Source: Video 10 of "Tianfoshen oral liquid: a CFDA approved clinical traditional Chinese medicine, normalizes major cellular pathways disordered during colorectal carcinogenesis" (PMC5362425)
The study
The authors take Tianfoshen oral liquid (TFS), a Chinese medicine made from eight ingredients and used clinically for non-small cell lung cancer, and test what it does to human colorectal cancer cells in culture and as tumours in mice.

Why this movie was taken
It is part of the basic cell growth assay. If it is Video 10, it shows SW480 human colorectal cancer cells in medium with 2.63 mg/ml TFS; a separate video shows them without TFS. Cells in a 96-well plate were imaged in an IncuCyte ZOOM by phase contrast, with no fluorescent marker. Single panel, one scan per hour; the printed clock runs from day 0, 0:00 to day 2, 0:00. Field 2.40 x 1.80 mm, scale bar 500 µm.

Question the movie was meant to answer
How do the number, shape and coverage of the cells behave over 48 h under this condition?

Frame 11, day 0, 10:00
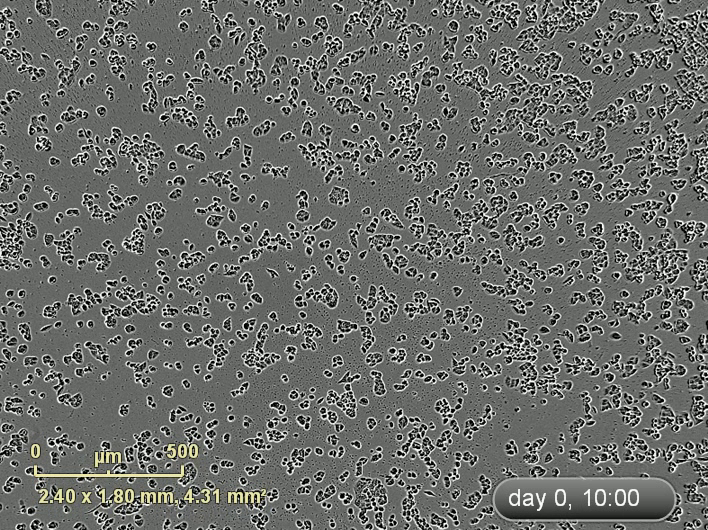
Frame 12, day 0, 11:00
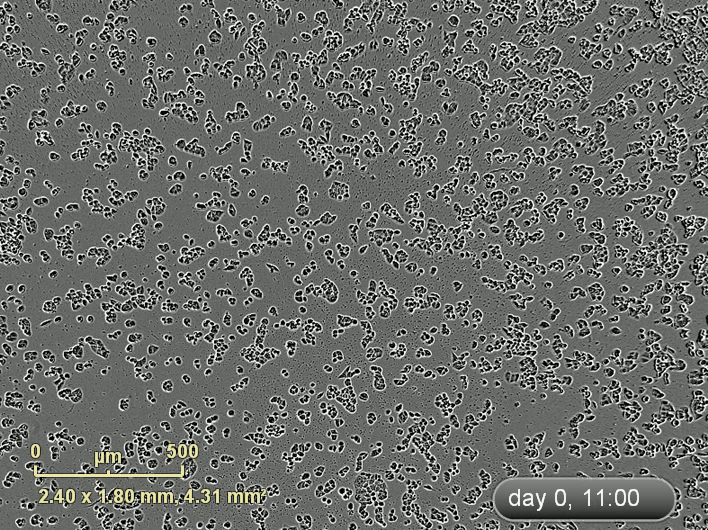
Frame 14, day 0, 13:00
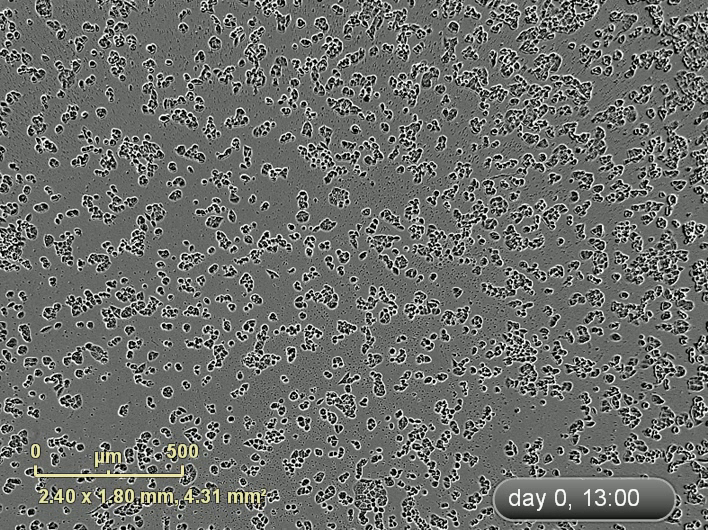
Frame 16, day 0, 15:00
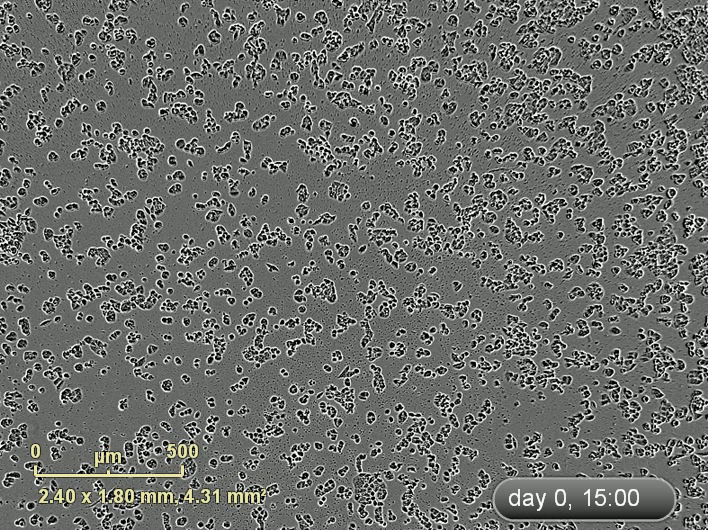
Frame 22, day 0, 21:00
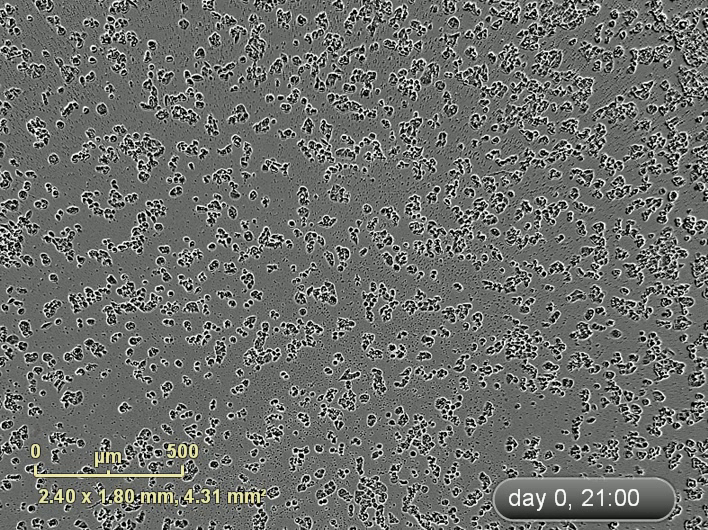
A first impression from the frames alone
One small body keeps widening for two days while nearly everything else shrinks. Seen: the pair shows four lobes at 7-8 h, merges into a smooth round outline by 9 h, then widens from about 30 to 50 µm between 18 and 48 h and touches a neighbour, with several dark patches inside. Inference: it may be a small clone that escapes the growth block, a multinucleate or polyploid giant cell after failed cytokinesis, or cell fusion. Any of these would be a minority response hidden by population cover.

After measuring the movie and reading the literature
Small cell cluster keeps widening despite the drug
In one well of colon cancer cells under a herbal medicine, a pair of cells became a smooth round cluster that nearly doubled in area over about 40 hours while most tracked neighbours stayed the same or shrank slightly, but the film cannot tell whether its cells divided, enlarged or swelled.

The widening body is real, but its cause cannot be decided: no nucleus, border, viability or washout information exists, and my one test of cell number failed.

Seen: a two-lobed pair shows a bright split at 4 h, four lobes at 7-8 h and a smooth round outline by 9 h. Its diameter then rises steadily from 37 to 51 µm, nearly doubling its area, with the side facing the touching neighbour excluded. A separate segmentation gives x1.42 by 30-36 h, before contact. Stage jitter was corrected.

The contrast with its neighbours was overstated. At 30-36 h, 34 isolated bodies had a median size ratio of 1.03; 8 had lost over a fifth and 5 had gained over 30%. Only 2 of those 5 are round clusters that stay intact. By the end, 20 bodies still tracked had median 0.92, with 6 of 20 clearly smaller. Three more clusters outside the tracked set widened by eye. Tracking favours isolated bodies in the sparse left part, so these counts do not describe the whole well.

In untreated SW480, 6 of 6 size-matched bodies widened faster than this one over the same early window. Among three other treated movies, one DLD-1 body and one HT-29 body widened in a similar way, the former turning ragged; LS174T bodies viewed were irregular. Such widening is therefore neither unique nor special to this well.

The early part fits two cells dividing and packing into a small cluster. After that, slow growth by division (42%) and enlargement without division (38%) are close to equal. The number of dark internal patches rises with area, but phase-randomised texture gives the same patch density as real cells (4.24 against 4.07 per 1000 µm2), so it says nothing about cell number. Cells arrested in G1 can keep enlarging, and the paper reports G0/G1 arrest in HT-29. Swelling before death remains possible, since one widening cluster later broke up and the mixture contains toad venom. A single giant cell has no positive support.

The dose is just under the paper's 48 h IC50 for SW480, so uneven slowing is expected. Figures 1, 5 and 6 and the supplement show population inhibition and HT-29 assays, and nothing on single clusters. Slow or undivided survivors hidden by bulk measures are already described. This is an ordinary example; nuclear and viability labels with washout would separate the readings.

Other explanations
1. Arrested cells in the cluster enlarging or flattening without dividing, about 38%. For: TFS raised G0/G1 in HT-29; cells arrested by CDK4/6 inhibitors keep growing in size (PMC10912267); no later division resolved. Against: most neighbours (26 of 34 within or below x1.2 or so by the ranked list) do not widen much; the cell-cycle data are HT-29, not SW480.
2. Slow swelling or blebbing of a dying cluster, about 14%. For: (276,51) widened then broke up; similar bodies acquire bright round spots; the mixture contains toad venom and bufalin inhibits the sodium pump (abstract). Against: steady widening, outline still smooth at 48 h. A keyword look for cell volume in PMC13565899 found nothing.
3. One multinucleate giant cell by failed cytokinesis or fusion, about 4%. For: lobe borders fade at 9 h. Against: never one cell on film; packing of a cluster looks the same; no nuclei visible.
4. Artefact or neighbour entering the outline, about 2%. Most widening precedes contact and excludes that side.

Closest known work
Nearest: PMC7055924 (opened), time-lapse of drug-treated melanoma cells in which some die, some survive undivided and some divide slowly, hidden by bulk measures. What is left as new here is only an unlabelled example in a TFS-treated colorectal well.
PMC10912267 (opened): arrested cells keep growing in size; different drug and lines, volume measured.
PMC11379671 (opened): SW480 holds cobblestone, spindle and compact-sphere subpopulations without any drug.
PMC13565899 (abstract and keyword look only). Abstracts only: PMC5862615 (bufalin, mitotic arrest), PMC9581214 and PMC11269155 (giant cancer cells), PMC6470413 (TFS in lung cancer patients).

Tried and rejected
Dark-patch count as a cell count: rejected by the phase-randomised null; my earlier support from patch density is withdrawn. 'Unique body' rejected. 'Nearly everything shrinks' rejected at 30-36 h, and only mild at the end. 'No similar body in other treated movies' rejected after viewing ten more bodies. Plain thresholded area at the end rejected because the neighbour and speckle merge. LS174T area gains not counted as repeats, because the viewed bodies were ragged or irregular.

